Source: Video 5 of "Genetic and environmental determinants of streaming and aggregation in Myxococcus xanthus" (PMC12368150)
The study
The authors film spots of the soil bacterium Myxococcus xanthus starving on agar. They define streams (dense regions of cells moving in parallel that persist) by cell movement, alignment, density and persistence, and ask how streams relate to the start of aggregates, in wild type and motility mutants.

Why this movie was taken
It is one example of wild type (DK1622) spotted at high density, 1.25 x 10^10 cells/mL, on TPM starvation medium. The suspension was not homogeneous, so clumps of cells, called non-developmental aggregates, can be present from the start. The single greyscale panel appears to be the tdTomato channel, in which about 1 cell in 20 carries the label; brighter means more labelled cells. It is a 400 by 400-pixel crop, one image per minute, 410 frames. A clock starting at 0 min and the label "Pre-stream" are printed on the first frame. Scale bar 50 µm.

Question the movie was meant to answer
How do the cells and any preexisting clumps rearrange during starvation, and where, when and from what does any new aggregate arise?

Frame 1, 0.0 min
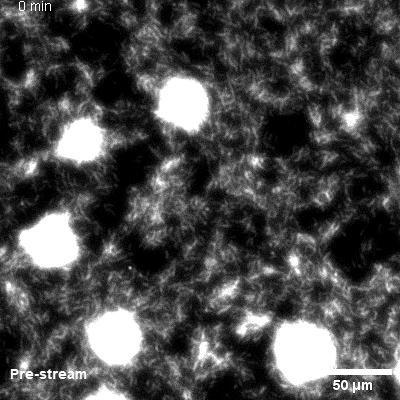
Myxococcus xanthus is a rod-shaped predatory soil bacterium, and here a crowded layer of it has just been deprived of nutrients. Its cells glide with two engines: Agl-Glt complexes that push against the surface at focal adhesions, and type IV pili that extend, stick to neighbours' exopolysaccharide and retract. The MglA/Frz system periodically swaps the leading and lagging poles, so cells reverse. In other work, starvation raises (p)ppGpp, and later C-signal reduces reversals, helping cells travel in aligned streams and pile into mounds that become spore-filled fruiting bodies. This experiment asks whether streams form here, and whether new aggregates grow from them, from preexisting clumps or elsewhere.

At the start, five whole clumps, each roughly 25–40 µm across with the lower right one the largest, and others cut by the field edges already stand among the cells. Being present at time zero, they are most likely non-developmental aggregates, probably cells cohering through pili and exopolysaccharide in the suspension. Their signal is saturated, so it hides internal packing. Between them, labelled cells form a patchy mesh of short, curved wisps pointing many ways, with local alignment but no long shared direction, consistent with "Pre-stream". The dark gaps hold few labelled cells, though unlabelled ones may fill them.

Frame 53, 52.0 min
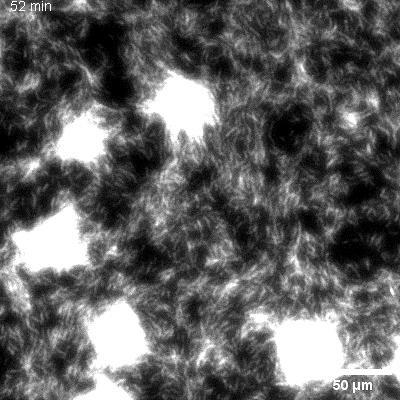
The preexisting clumps are loosening at their edges but staying anchored, while the layer between them becomes more evenly mixed. Each clump keeps its place, yet the rounded outlines turn angular. The uppermost whole clump already shows short tongues by 9 min, and at 52 min its lower edge is a fringe of cells pointing radially. Probably peripheral cells are gliding out in small cohesive groups, held by pili and exopolysaccharide, although cells joining the clump or the mass flattening onto the agar could give a similar shape. Labelled cells have also entered much of the dark gap between the upper clumps, which fits gliding at a few micrometres per minute with frequent reversals, a combination that spreads cells without net transport.

Neighbouring cells align in short patches, but no long, persistent parallel band or new aggregate has formed. Focus shifts between frames, so modest brightness changes do not reliably report density.

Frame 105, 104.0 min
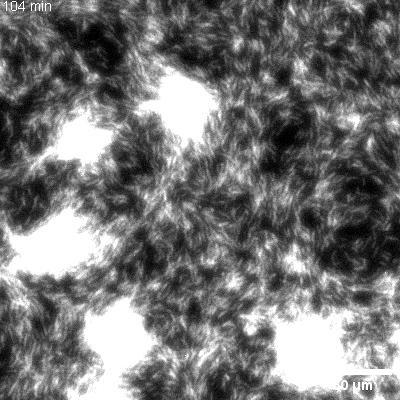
The preexisting clumps are now spreading along particular directions and beginning to connect, while remaining anchored. The middle left clump lengthens toward the centre by roughly 10 µm, and the lower left clump fuses with the one cut by the bottom edge, their narrow gap filling for good by about 60 min. Rising brightness can enlarge saturated outlines, but growth this lopsided is probably real. It is far slower than single-cell gliding, suggesting that cells reverse often and stay tethered by pili and exopolysaccharide, or that arrivals and departures nearly balance. Protrusions also turn over: the forked lower fringe of the uppermost clump has shrunk to one taper.

Between clumps, labelled cells fill more of the dark gaps and align in somewhat longer patches, including a slanting band below the uppermost clump. Steric contact between gliding rods could produce this without developmental signalling. Patches still shift and reorient, so I see no persistent stream, and no new aggregate.

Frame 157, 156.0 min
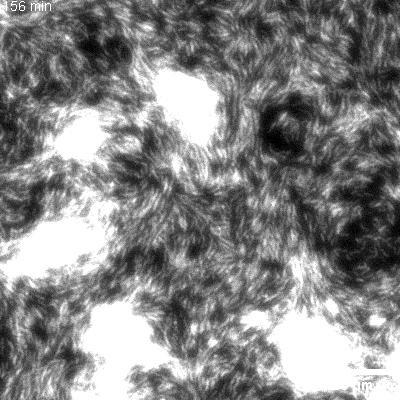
The cell layer between the clumps is gaining longer-range order: short patches are merging into parallel domains tens of micrometres long. Cells line up along the right flank of the uppermost clump, and below it they fan out from a point where several orientations meet. Above the lower right clump, a loose bright patch becomes a tapering band of cells pointing into the clump, recognisable from about 121 min. Steric alignment of crowded rods probably drives this, with clumps orienting the cells beside them; less frequent reversals could contribute, but still orientation cannot show that. These bands are candidate early streams, since sustained flow is unproven.

The clumps keep remodelling in place. The uppermost loses its side spike by about 121 min, the lower left extends a tongue toward the centre, and the lower right spreads toward the field edge. The middle left clump's upper edge becomes ragged, suggesting exchange with the layer. A dark gap right of the uppermost clump becomes more sharply ringed, with labelled cells inside. No new aggregate is evident.

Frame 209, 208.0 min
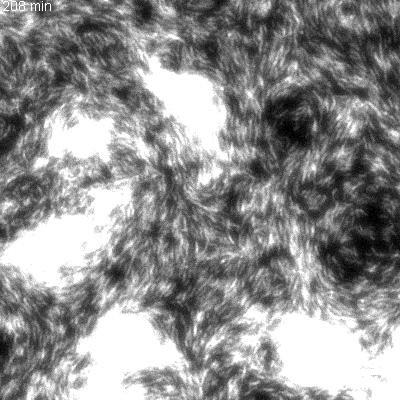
The cell layer has reached the streaming stage, as the authors' "Peak Stream" label, printed from about 175 to 204 min, indicates. The candidate stream above the lower right clump supports this: its dense, parallel cells keep roughly the same place and axis from about 121 min and now reach farther upward. Individual cells are probably renewing a stable lane, held by alignment, cohesion and perhaps fewer reversals, though their net direction is unresolved here.

Beneath the uppermost clump, misaligned domains still meet along a seam. By 182–191 min the clump sends a tongue toward it, with cells curving around the tip; by 208 min this has shortened, leaving a small dense patch. In other, thin Myxococcus layers, comet-shaped orientation defects gather cells and triangular ones deplete them [PMC11754464], which could contribute here.

The middle left clump extends toward the ragged, broadening clump above it. Preexisting clumps are thus still exchanging or redistributing cells, and no separate, lasting new aggregate has appeared in the streams.

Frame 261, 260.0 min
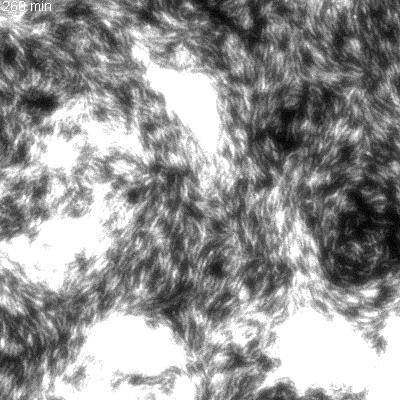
The stream feeding toward or away from the lower right clump is consolidating, while the two left clumps are loosening. The stream keeps its place for the whole interval and becomes denser and broader by 251–260 min. It runs along the flank of the large region poor in labelled cells, where cells curve around the rim, so alignment along this boundary probably helps hold the lane in place. Net flow is still unresolved.

The upper left clump loses its compact core and becomes a patchy network, and its neighbour below develops internal gaps. Cells are probably dispersing into the layer or spreading thinner as cohesion yields to motility, and a focus shift is unlikely to explain this because the uppermost clump stays sharp and compact, though narrower.

Beneath that clump, the dense patch fades by 225 min, returns as a tongue around 251 min and thins again, so it was not a stable aggregate seed. The seam below also softens as central cells align more uniformly. The ringed gap breaks open by 260 min as labelled cells enter. I still see no lasting new aggregate.

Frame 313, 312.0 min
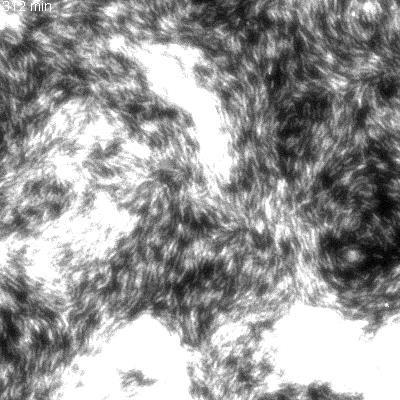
The wild-type layer is now linking clumps through aligned lanes, while the two left clumps keep dissolving. The uppermost clump stretches into a curved, tapering band, roughly 90 µm long by 286 min and 110 µm by 303–312 min, and its tail reaches toward the stream above the lower right clump. By 312 min, aligned cells nearly bridge the two. Cells leaving the tail could feed the stream, but equally the stream could supply the clump; direction is unresolved. The stream keeps its place but thins and varies, so its earlier consolidation did not simply continue.

The middle left clump loses much of its solid core and becomes streaky with aligned cells, while cells arc around the upper left network. This fits cohesive masses fraying into the motile layer, though flattening could contribute. Where these domains meet, cells fan around a sparsely labelled point that has been recognisable since about 225 min and persists here. Cell orientation turns around it as in a comet-shaped defect. In thin Myxococcus layers that type draws cells in [PMC11754464], so its sparse core here is unexpected and suggests that the rule does not carry over simply to this thicker, clumped layer. The lower clumps remain compact. A small bright spot in the sparsely labelled region, visible from about 300 min, is too recent to call an aggregate.

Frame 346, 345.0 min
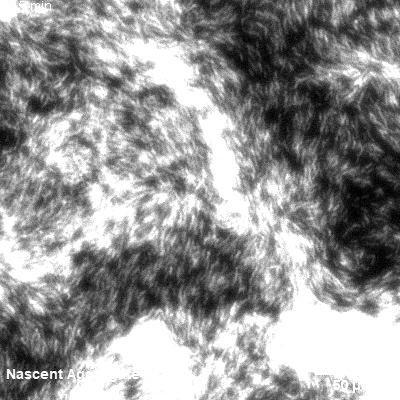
The wild-type cells are concentrating into a dense bridge between two preexisting clumps just as the authors mark the start of a nascent aggregate at 345 min. The uppermost clump's tail pushes toward the lower right clump by 328 min and meets the stream around 334 min. The junction then fills within about ten minutes, while the clump's upper body becomes patchier. This suggests net transfer of cells along the tail, and it fits the authors' description of a preexisting clump relocating through a stream. The stream could also supply cells from the other end, because individual cells are not followed. In other work, cells slow inside aggregates and reverse less often when heading toward them [PMC10654071]; either could help cells accumulate here, as could cohesion.

The layer below loses labelled cells, as does the layer on the far side of the bridge toward the upper right, so density is becoming more uneven. The large sparse region beside the stream hardly changes. The left clumps fray further into curved arcs. The isolated spot seen at 312 min did not persist, but near the upper right edge, cells now radiate from a bright patch that strengthens from about 334 min. That patch is a second local accumulation, whose persistence is untested.

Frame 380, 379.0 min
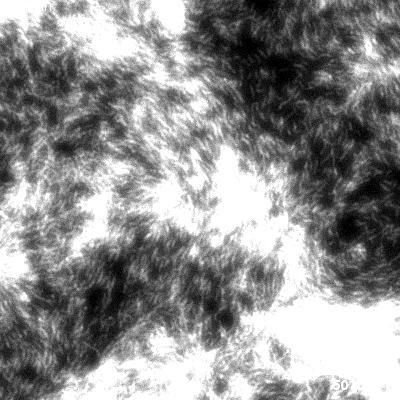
The uppermost clump is being relocated: its cells thin out at the original site while a broader mass gathers at the junction, about 75 µm away. The bridge is still continuous at 351 min, then its dense core splits from about 356–362 min as its lower half widens. By 379 min streaky, aligned cells replace most of the upper half, and dense signal fills most of the junction but only a small part of the clump's first position. This order fits cells moving down the lane and being retained where traffic and cohesion are high. Some probably spread into the neighbouring layer or go the other way, since dense cells also appear at the upper field edge from about 351 min; those may instead have come from outside the field. From the left, cells line up in arcs converging on the mass, so a second supply route is plausible.

The mass stays joined to the lower right clump, so it arises from clump material and a stream rather than in isolation. The lower left clump loses most of its solid core over about 351–379 min, and the upper left network fades, so compactness does not guarantee survival. The upper right patch is strongest around 362–370 min, then weakens and breaks up, making it a poor candidate for the nascent aggregate. The "Nascent Aggregate" label ends after 374 min, but the mass's lasting fate remains open.

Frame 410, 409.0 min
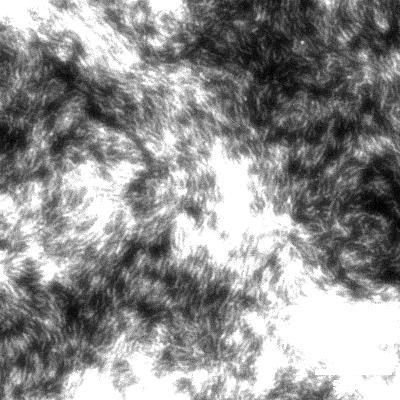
The wild-type cells keep the junction mass through the end of the movie, but it does not round up into a compact mound. Its core stays in place through 409 min, giving it over an hour of persistence since about 345 min, and the uppermost clump's original site is left with only streaky, aligned cells, so the relocation is not reversed here. The mass is most compact around 385–389 min, roughly 55 by 40 µm, then draws out to about 70 by 30 µm as its bright area shrinks. Its connection to the lower right clump stays patchy, with streaky, aligned cells. Local retention by cohesion and slowed traffic probably balances continued loss, since the cells remain motile.

To the left, cells gather into shifting dense patches that become a broad whorl by 409 min. A gap with few labelled cells opens between it and the mass from about 385–399 min, so supply from that side is probably limited by now. The whorl is too changeable to call an aggregate.

The lower left clump remains dispersed, while the lower right stays dense. The nascent aggregate therefore arose late, where a clump shifted along a stream toward another clump; whether it matures into a fruiting body is beyond this movie.

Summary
Starving Myxococcus xanthus rods glide with Agl-Glt motors and type IV pili, reverse periodically and cohere through exopolysaccharide, so a dense layer can align, flow and accumulate without a leader. At 0 min, compact preexisting clumps, about 25–40 µm across, stand in a layer with only short-range alignment. By 52–104 min the clumps fray and spread while staying anchored, and labelled cells enter the sparse gaps. By 156–208 min short patches have merged into longer parallel domains, including a stream in place above the lower right clump from about 121 min; alignment is greatest around 234–312 min. By 260–312 min the two left clumps loosen into networks, and the uppermost stretches into a tapering band about 110 µm long. Its tail meets the stream around 334 min, and cells concentrate at the junction by 345 min. By 379 min the clump's original site holds little dense signal, and a junction mass about 75 µm away remains, irregular, at 409 min. Steric alignment, cohesion and slowed traffic probably explain this; reduced reversals under C-signal are possible but not shown.

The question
The movie largely answers this. Preexisting clumps fray, spread, stretch or dissolve while the layer aligns (compare 0, 104 and 260 min), and only the lower right clump stays largely dense. The new aggregate arises late, from about 334–345 min, where the tail of the uppermost clump meets the stream, and it lasts to 409 min. The printed stages, peak stream at 175–204 min and nascent aggregate from 345 min, match the authors' Supplementary Video 6, which they describe as a preexisting clump relocating through a stream. The frames agree: the clump's site empties as the junction fills. Left unresolved are how much the stream, the lower right clump and the neighbouring layer also contribute, the paths of single cells, and maturation. Saturation hides density, and cell movement along the lane shows no clear net direction from minute to minute.

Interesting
First, neighbouring clumps meet different fates: the left ones dissolve, the uppermost relocates and the lower right, the largest whole clump at the start, persists. In developmental aggregates elsewhere, smaller ones disperse more often, as cells near them change when they reverse [PMC10654071]; size could matter here too. I am confident of the difference, not its cause; confocal height maps, matrix staining and photoconverted clump cells would test it.

Second, the stream holds its place beside a sparsely labelled region that stays sparser than the stream from 0 to 409 min, with cells curving along its rim. A boundary in density, film thickness or matrix may guide the stream. I am moderately confident of the association. Labelling all cells would show whether the region is truly sparse, and patterned agar or seeded gaps could test guidance.

Third, cells fan around a sparsely labelled point between the left domains and the uppermost clump from about 225 min until the bridge forms. Orientation around it turns as in a comet-shaped (+1/2) defect, a type that draws cells in and promotes new layers in thin Myxococcus layers [PMC11754464], so its sparse core is unexpected. My confidence in the defect type is moderate and in any link to depletion low. Mapping cell velocity around it, labelling all cells, and repeating this in reversal mutants such as frz would test whether such defects move cells toward or away from accumulation sites.

